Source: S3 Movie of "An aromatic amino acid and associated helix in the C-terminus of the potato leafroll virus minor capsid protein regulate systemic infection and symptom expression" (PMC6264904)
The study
Potato leafroll virus (PLRV) is an aphid-transmitted plant virus limited to the phloem. Its minor capsid protein, the readthrough protein (RTP), has a variable C-terminal region. The authors make mutations in this region, infect several host plants, and follow virus spread, symptoms and where the protein sits in leaf cells.

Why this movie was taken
It is part of the localization experiments, in which normal or mutant RTP fused to GFP is made in leaves with or without the virus. Here mature (source) Nicotiana benthamiana leaves were co-infiltrated with Agrobacterium carrying GFP-RTP(Δ5aa), which lacks five amino acids near the C-terminus, and Agrobacterium carrying a full-length infectious PLRV clone. Green is GFP, so it reports the mutant RTP; the virus itself is unlabelled. Live confocal imaging 3 days after infiltration, single panel, 138 frames; the frame interval is not stated and no clock is printed. Scale bar 20 µm. The white arrow was added by the authors. A companion movie shows normal GFP-RTP with the virus.

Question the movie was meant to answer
Where in the cell is the mutant RTP found when the virus is present, and does its distribution change over time?

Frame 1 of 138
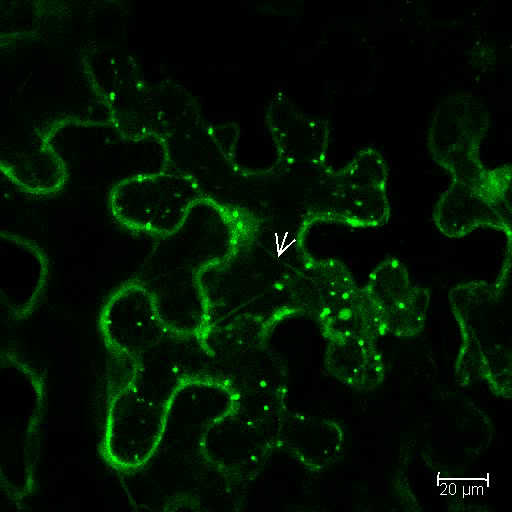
These are leaf epidermal pavement cells, interlocked by their lobes and each filled by a large vacuole that presses the cytoplasm into a thin layer under the wall. Strands of cytoplasm cross the vacuole. In plant cells generally, actin filaments and myosin motors stream organelles through both compartments. PLRV normally stays in the phloem, but Agrobacterium delivers its genome and the GFP-RTP(Δ5aa) gene directly into these cells. The virus is unlabelled, so which cells contain it cannot be seen. The experiment asks where RTP lacking five C-terminal residues resides alongside the virus, and whether it moves.

The mutant protein now occupies two pools. One is diffuse, outlining the lobes as cortical cytoplasm and faintly filling thin strands across the vacuole, including one near the arrow. The other is concentrated in many bodies of roughly 1–2 µm, scattered along the cell edge and clustered in the central cell's cytoplasm, with one larger body of about 5 µm. These could be protein aggregates or RTP associated with organelles or virus; GFP alone cannot distinguish them. Neighbouring cells have the diffuse pool but few bodies, perhaps because of expression level, infection or focal plane. The broad hazy patches may be nuclei or thicker cytoplasm. Movement cannot be judged yet.

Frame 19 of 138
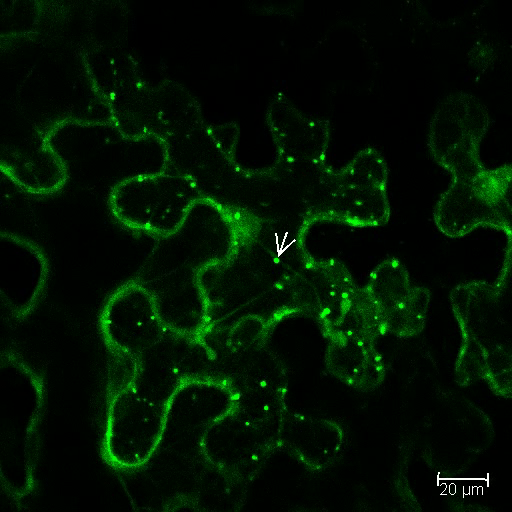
The cell is now carrying one RTP(Δ5aa) body along a transvacuolar strand. The body is one of two bright ones that lie in the hazy cytoplasmic patch, perhaps around the nucleus, at the start; it stays there for about six frames, then leaves and travels about 20 µm to the arrow, while its partner stays. It moves up to 3 µm per frame as it leaves, then slows almost to a halt. A directed but uneven path along a strand is not diffusion. It fits actomyosin streaming, as known for plant organelles, with the slowdown perhaps reflecting motor detachment or tethering. The body could be an organelle carrying RTP or an aggregate swept along: in plant cells, inclusions of a foreign animal-virus protein also move much as organelles do (PMC13680970), so directed motion does not identify it.

Most other bodies, including many at the cell edge and one at the neighbouring strand, hardly move, so mobility is selective, probably because they are anchored or in static cortical cytoplasm. The diffuse cytoplasm is also being remodelled: a loop sharpens below the strands. The 5 µm “body” I noted earlier stretches into an irregular shape, so it may be a pool of thick cytoplasm rather than a solid aggregate.

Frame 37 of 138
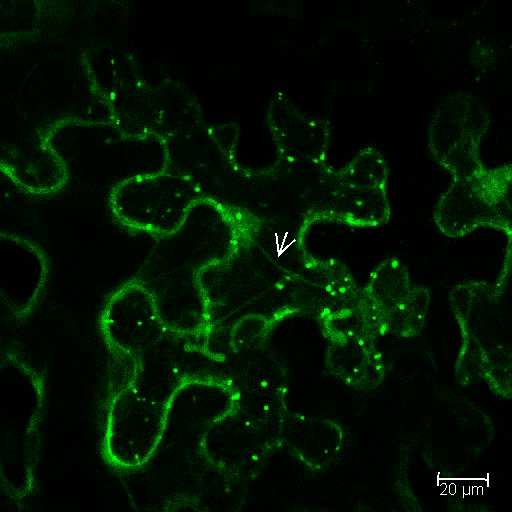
The tracked RTP(Δ5aa) body resumes its run along the transvacuolar strand, so its near-halt was a pause, not lasting detachment or tethering. It first slows again just past the arrow, then accelerates to about 7 µm in the last three frames. It ends about 23 µm farther on, beside other bodies in the cytoplasm across the vacuole. This stop-and-go motion in one direction fits myosin-driven streaming on actin, though neither is labelled. The body remains compact; proximity to the cluster does not show fusion.

The track itself is also changing. The strand, which had curved down toward the cell edge, shifts alongside the neighbouring strand and now runs more directly into the cluster, perhaps because actin bundles slide or join. Nearby, the thick cytoplasm sends out branched fingers and reshapes into a hook, supporting a fluid pool rather than a solid aggregate. Most bodies at the cell edge and within the hazy patch stay put, so long-range transport remains selective.

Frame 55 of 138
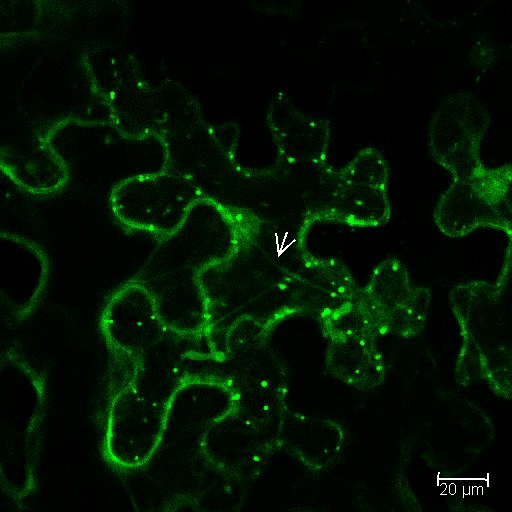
The cell carries the tracked RTP(Δ5aa) body on beyond the end of the strand. The body slips between two resident bodies and runs about 11 µm more, at nearly 3 µm per frame, to the tip of the hook of thick cytoplasm, which it reaches by frame 41. The two residents are back as separate spots in their old places, so the mover is most probably the body that had just arrived. It then cannot be told apart from the hook; it has either entered that cytoplasm or passed behind it. An extra bright spot that appears later at the hook's base could be the same body, but I cannot follow it there.

I see no new body cross the vacuole. The arrowed strand persists, bending and then straightening into the cluster. An empty but visible track suggests that cargo, not just a path, limits transport, although a quick run could be missed.

The diffuse pool keeps changing shape: the hook's upper arm bends and its tip swells, the loop flattens, and the finger at the cell edge levels into a T with one swollen tip. This probably reflects streaming and actin remodelling that move cytoplasm generally, rather than specific RTP traffic. Most cell-edge bodies stay put, so the two-pool distribution is unchanged.

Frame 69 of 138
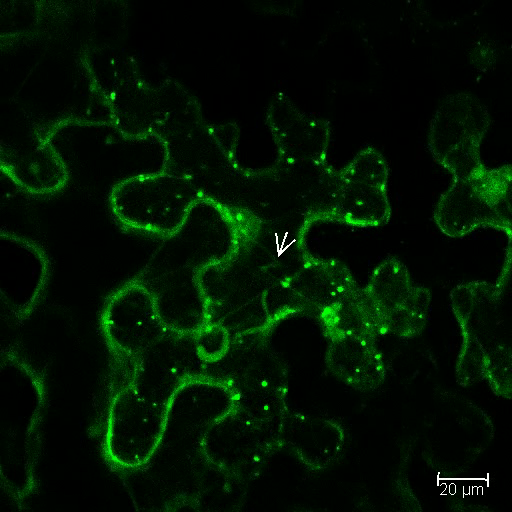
The cell is now rerouting the transvacuolar track itself. The arrowed strand, straight at first, kinks beside the pair of RTP(Δ5aa) bodies on the neighbouring strand and zigzags. Then its two halves part company. The half nearer the hazy patch shrinks to a short visible fragment near the arrow, while the far half pulls straight and remains visible from the pair to the cluster. Strands in plant cells are stabilised by actin and rearranged by myosin (PMC1190192), so the near half probably lost tension, slid or detached, although part may simply have left the focal plane. My “empty but visible track” therefore described only a passing state. The two bodies of the pair shift just 1–2 µm, but this brings them from about 3 µm apart into contact where the far half now starts. I see no long-range run.

Cytoplasm is reshaped faster than the bodies move. The T-shaped finger curls stepwise into a ring about 12 µm across, perhaps folding around a pocket of vacuole. The flattened loop straightens, and a new finger rises beside it. The hook in the cluster compacts into a rounded mass, again behaving as fluid cytoplasm, though bodies within it could be gathering. Cell-edge bodies largely hold their places, and both RTP pools persist.

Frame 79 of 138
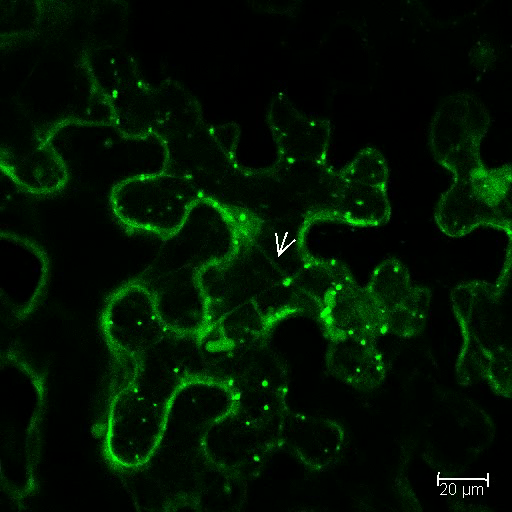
The cell rebuilds the near half of the arrowed transvacuolar strand, so the break was temporary. A short branch beside the arrow extends within a few frames and reaches the RTP(Δ5aa) bodies on the neighbouring strand, where it lines up with the far half, which had remained. A straight track then runs again from the hazy patch to the cluster. Actin bundles probably reattached or came under tension again, though a return to the focal plane could contribute. The two bodies stay at the crossing, pressed together but still elongated as a pair, and I see none travel the renewed track.

The ring opens quickly into a stalk with a bar-shaped foot about 11 µm long. This weakens my idea of a fold around vacuole and favours a curling, flexible cytoplasmic strand. The finger beside the thick cytoplasm at the cell edge reaches the neighbouring strand, perhaps forming a new link.

In the cluster, the rounded mass stretches into a rod, then looks lumpy, as if bodies lie within deforming cytoplasm. Most cell-edge bodies remain in place.

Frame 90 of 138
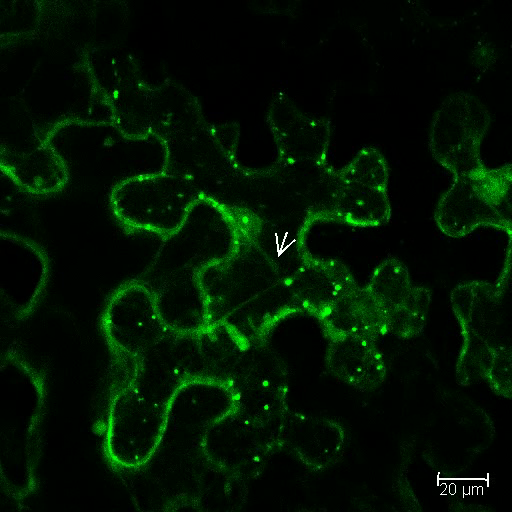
The cell loses the rebuilt far half of the arrowed strand. The segment from the RTP(Δ5aa) bodies to the cluster is clear at first and gone by mid-interval, with only a faint trace returning at the end; the near half then bends and fades just short of the bodies. The pair at the crossing rounds up: two touching spots become one nearly round spot about 3 µm across. They may have fused, or one may now lie behind the other; GFP at this resolution cannot tell. This body stays on the neighbouring strand, which remains taut, so it probably belongs to that track or is tethered there. No body makes a long run.

In the cluster, the lumpy mass contracts, rounds up and then thins, leaving a few compact bodies beside the thick cytoplasm. This strengthens the view that discrete bodies sit within a deforming fluid pool, though some of the pool may have left the focal plane.

The bar-shaped foot swings round and merges with its stalk into a club about 12 µm long, brightest at its tip, as cytoplasm flows or is pulled along it. The finger's link to the neighbouring strand proves transient: it retracts, touches again and withdraws. Most cell-edge bodies remain fixed.

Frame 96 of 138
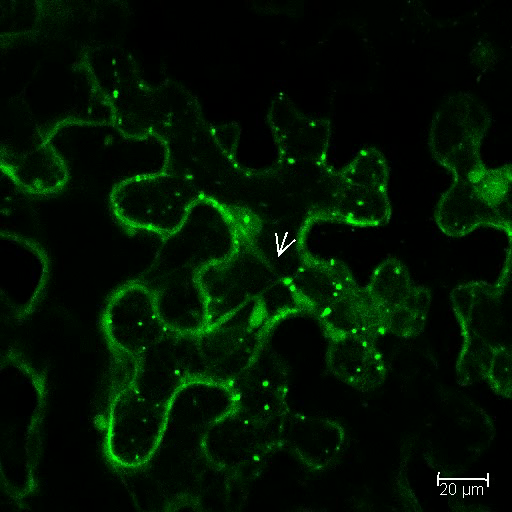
The cell is now carrying a whole mass of RTP(Δ5aa)-containing cytoplasm along the neighbouring strand. The club swings on its stalk away from the cell edge, then advances about 12 µm as a spindle hanging from the strand. The strand thickens behind the attachment and bends there by the end, as if under load. Sliding of the attachment along actin, or zippering of the stalk onto the strand, could explain this steady motion.

One body also becomes mobile. It lifts off the thick cytoplasm and moves roughly 8 µm, mostly late, to within about 4 µm of the body on the strand. A wedge of cytoplasm rises behind it, so it is probably drawn along a new link rather than drifting freely. They remain separate.

On its other side, the thick cytoplasm extends a long arm downward, absorbing the finger's base. The arrowed strand briefly regains its contact with the body at the crossing, then recedes and extends again, while most cell-edge bodies stay fixed.

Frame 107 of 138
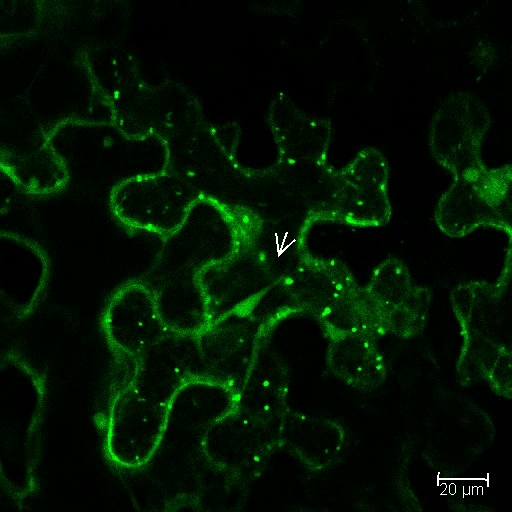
The cell now carries an RTP(Δ5aa) body along the arrowed route in reverse, toward the hazy patch from which the first tracked body came. The body that lifted off the thick cytoplasm meets the one at the strand junction, rolls round its side while the two overlap, and comes out on the far side. It ends about 14 µm away, mostly in a fast run before slowing. The contact was therefore not lasting fusion. The traveller is most probably the newcomer, because it passes round continuously and the larger, brighter resident keeps its size and its place, which supports local tethering of the resident. In other plant cells, lipid bodies run in opposite directions on closely aligned paths and depend on myosin (PMC7073070), so two-way traffic here would not be unusual. The strand is barely visible, so the track is inferred.

The wedge behind the pair fades. The hanging spindle stops advancing, shortens and flattens into the strand as a swelling, then slips back about 5 µm toward the cell edge, so neither steady sliding nor simple zippering explains it fully. The long arm of thick cytoplasm thins and straightens, reaching the lower cell edge, probably as a new transvacuolar strand. In one neighbouring cell a rounded mass of 5–6 µm now stands out beside the hazy patch; it could be thick cytoplasm or a large body. Most cell-edge bodies remain fixed.

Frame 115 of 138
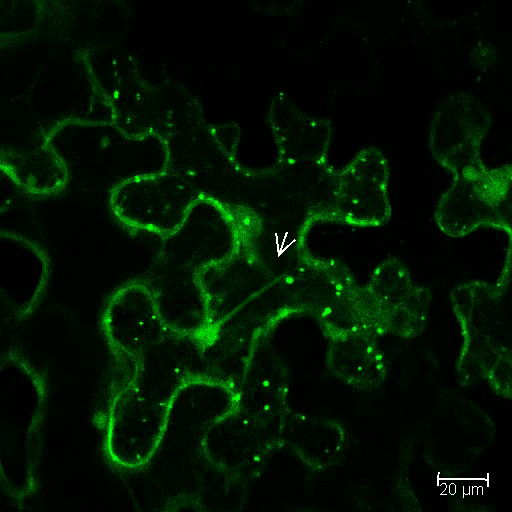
The cell now drains a mass of RTP(Δ5aa)-containing cytoplasm back along the neighbouring strand to the cell edge. The swelling barely moves at first, then stretches, runs most of its roughly 18 µm within a few frames, and rounds up where the strand meets the cortical cytoplasm. It leaves a thin, straight strand, so the swelling was a mobile packet. Streaming along actin, perhaps helped by strand tension, could drive this return. The bright body at the strand's far end stays put while the packet leaves, so local anchoring remains plausible and bulk flow does not sweep up every body.

The returning body changes direction. It first moves back about 4 µm toward the junction, where a short tail of cytoplasm from the hazy patch reaches it by frame 110, then turns and moves about 8 µm toward the patch at the tip of that tail, for a net gain of only about 5 µm. A body that reverses on the same route has probably switched tracks or motors, or is being pulled by the tail as it shortens.

The long arm from the thick cytoplasm becomes stepped and its lower part fades, so that new strand is also unstable. Most cell-edge bodies stay fixed, and both RTP pools persist.

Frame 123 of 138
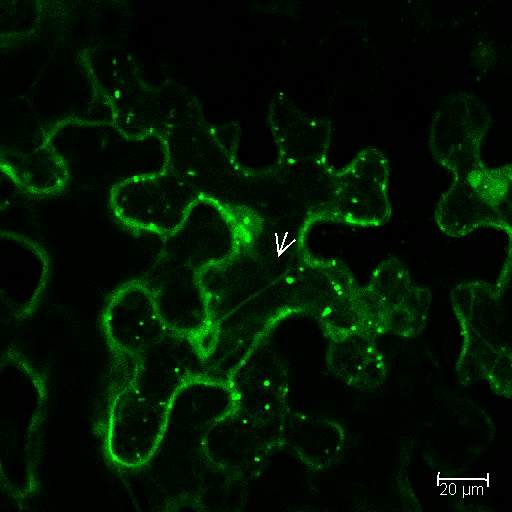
The cell completes the RTP(Δ5aa) body's reverse trip: the body leaves the tail tip and travels about 10 µm into the hazy patch, most of it early, then settles beside the bodies there. The tail fades behind it. Two-way traffic on this route is now clearer, and the patch acts as both source and destination. The bodies crowd together without evident fusion, and GFP cannot show whether the patch surrounds the nucleus.

The packet that drained to the cell edge does not simply disperse. It extends into the vacuole, then opens into a teardrop-shaped loop about 12 µm long, probably as cytoplasm spreads around a pocket of vacuole or along a curved strand. The strand it travelled thins further, while the bright body at its far end stays put, again separating bulk flow from body movement.

The long arm from the thick cytoplasm regains its lower part and connects to the cortical cytoplasm, so its earlier loss was temporary. Most cell-edge bodies stay fixed.

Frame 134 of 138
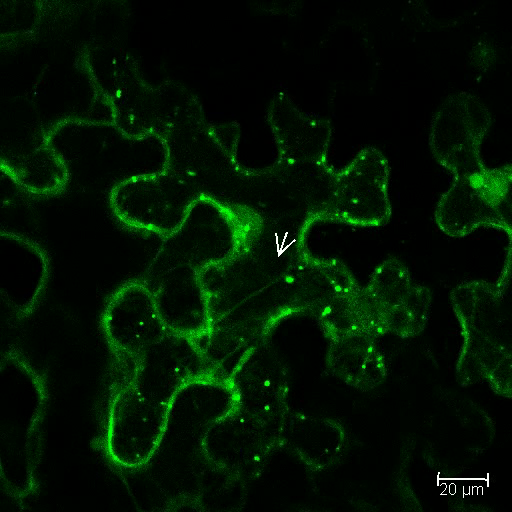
The cell again breaks the long arm between the thick cytoplasm and the cortical layer. The arm is continuous at first, then thins and becomes stepped midway, and ends as two offset pieces: a straight stub of about 15 µm rising from the cell edge and a curved remnant above. The connection therefore keeps forming and failing, probably as actin bundles slide or detach, though the middle could have tilted out of focus.

Meanwhile, the teardrop loop narrows as its tip links to the cytoplasm at the lower cell edge, where thin strands now fan out. Cytoplasm from the packet is probably draining into this network. The strand the packet travelled dims but survives, and its bright body stays put.

Inside the hazy patch, the crowded RTP(Δ5aa) bodies come apart again. One, probably the body that had just returned, moves about 4 µm back toward the base of the old tail, pauses there and dims as if leaving the focal plane, while the brightest body shifts about 3 µm toward it. Their separation argues against fusion after the return trip and shows that arrival in the patch is not a final capture. No body makes a visible long run; most cell-edge bodies remain fixed and both pools persist.

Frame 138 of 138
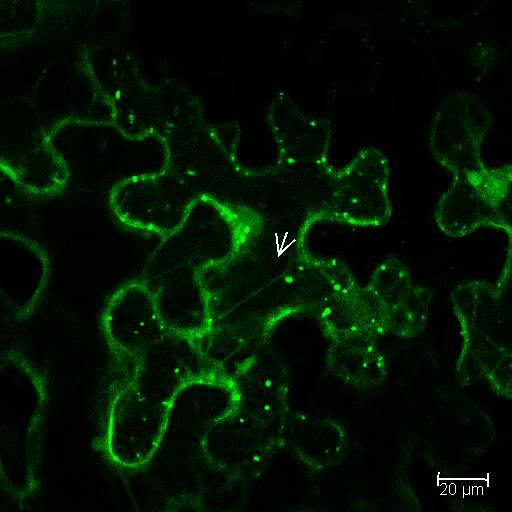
The cell retracts what remains of the long arm. The straight stub on the lower cell edge first thins at its base, then separates from the cortical cytoplasm and shortens from about 15 µm to an isolated rod of about 10 µm. The arm has probably lost its actin anchorage there, although a thin connection could lie outside the focal plane. The teardrop loop narrows further, and fine strands still rise from the cell edge beside it.

In the hazy patch, the dimmed RTP(Δ5aa) body brightens and moves about 4 µm inward again, so it shuttles at the patch margin; the bodies there remain separate spots. The bright body stays at the end of its dim but intact strand.

Over the whole movie, the mutant protein keeps both pools: diffuse cytoplasm that is constantly remodelled, and discrete bodies that mostly stay put, with occasional runs in either direction. Its distribution therefore changes locally, without an overall shift. The movie alone cannot show what the bodies contain, or whether the virus or deletion causes this pattern; that needs the companion movie and virus-free controls.

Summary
Agrobacterium-delivered RTP(Δ5aa) occupies two pools in these vacuolated epidermal cells: diffuse cytoplasm and discrete bodies. Streaming on actin, known in plant cells but unlabelled here, probably drives most of the movement.

- Frames 1–41: One body leaves the hazy patch, pauses near the arrow, runs along the transvacuolar strand, slips through the cluster and reaches the tip of a hook of thick cytoplasm, almost 60 µm along its path.
- Frames 42–90: The cell bends that strand, breaks and rebuilds its near half, then loses its far half. Two bodies at the crossing come together and end as one round spot. No body makes a long run that I could follow.
- Frames 91–115: A packet of cytoplasm advances along the neighbouring strand, then drains back to the cell edge.
- Frames 91–123: Another body meets the one at the crossing, passes round it, and travels in reverse to the hazy patch, with one back-step on the way.
- Frames 124–138: A long cytoplasmic arm breaks and retracts, and a body, probably the returned one, shuttles about 4 µm at the patch margin.

Of 121 bright spots followed almost throughout, 100 stay within 4 µm of where they start. With no frame interval, speeds cannot be given per second.

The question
The movie answers this partly. With the virus clone co-infiltrated, RTP(Δ5aa) lies in cortical cytoplasm, transvacuolar strands and hazy thick patches, and in many bodies at the cell edge and in the central cell's cluster (frames 1, 55 and 138). Its distribution changes locally: one body crosses outward (frames 1–41), another returns (97–123), and diffuse cytoplasm is reshaped throughout. The overall two-pool pattern persists. The companion movie of normal GFP-RTP with virus also shows faint cortical signal and small bodies, so neither is peculiar to the mutant. Its field also holds three compact bodies of 5–6 µm that stay in place, but one field of each cannot establish a difference. Without markers, the movie cannot identify the bodies, show whether the patches surround nuclei, or show whether any lie at plasmodesmata. It also cannot confirm infection of each cell, or attribute the pattern to virus without virus-free controls.

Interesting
1. Selective mobility. The bright body on the neighbouring strand stays while a cytoplasmic packet drains away (frames 107–115) and while another body passes round it (97–103); most cell-edge bodies never leave. Some may be tethered, perhaps to ER, plasma membrane or plasmodesmata. I am confident of the observation, but not of the anchor. Test with ER and plasmodesmal markers, and with latrunculin or dominant-negative myosin XI tails.

2. Two kinds of contact. One body overlaps another and leaves (frames 97–103), and bodies crowded in the patch separate again (123–128), yet the pair at the crossing becomes one round spot (68–85) and is not seen to separate again. The bodies could be membrane-bound organelles, solid aggregates or slowly merging material. Directed runs do not decide it, since inclusions of a foreign viral protein also move like organelles in plant cells (PMC13680970). Another PLRV protein, P3a, can localise to mitochondria in this cell type (PMC6265731), so a mitochondrial marker is worth including. Confidence is moderate, because overlap may be optical. Test with photoconvertible RTP, FRAP, organelle markers and electron microscopy.

3. Neighbouring cells differ. Several show the diffuse pool with few bodies (frames 1 and 138), and one gains a rounded mass of 5–6 µm beside its hazy patch. Body formation might depend on RTP dose or infection. Confidence is low, because focal plane differs. Test with z-stacks, a tagged virus or viral RNA detection, and graded RTP expression.

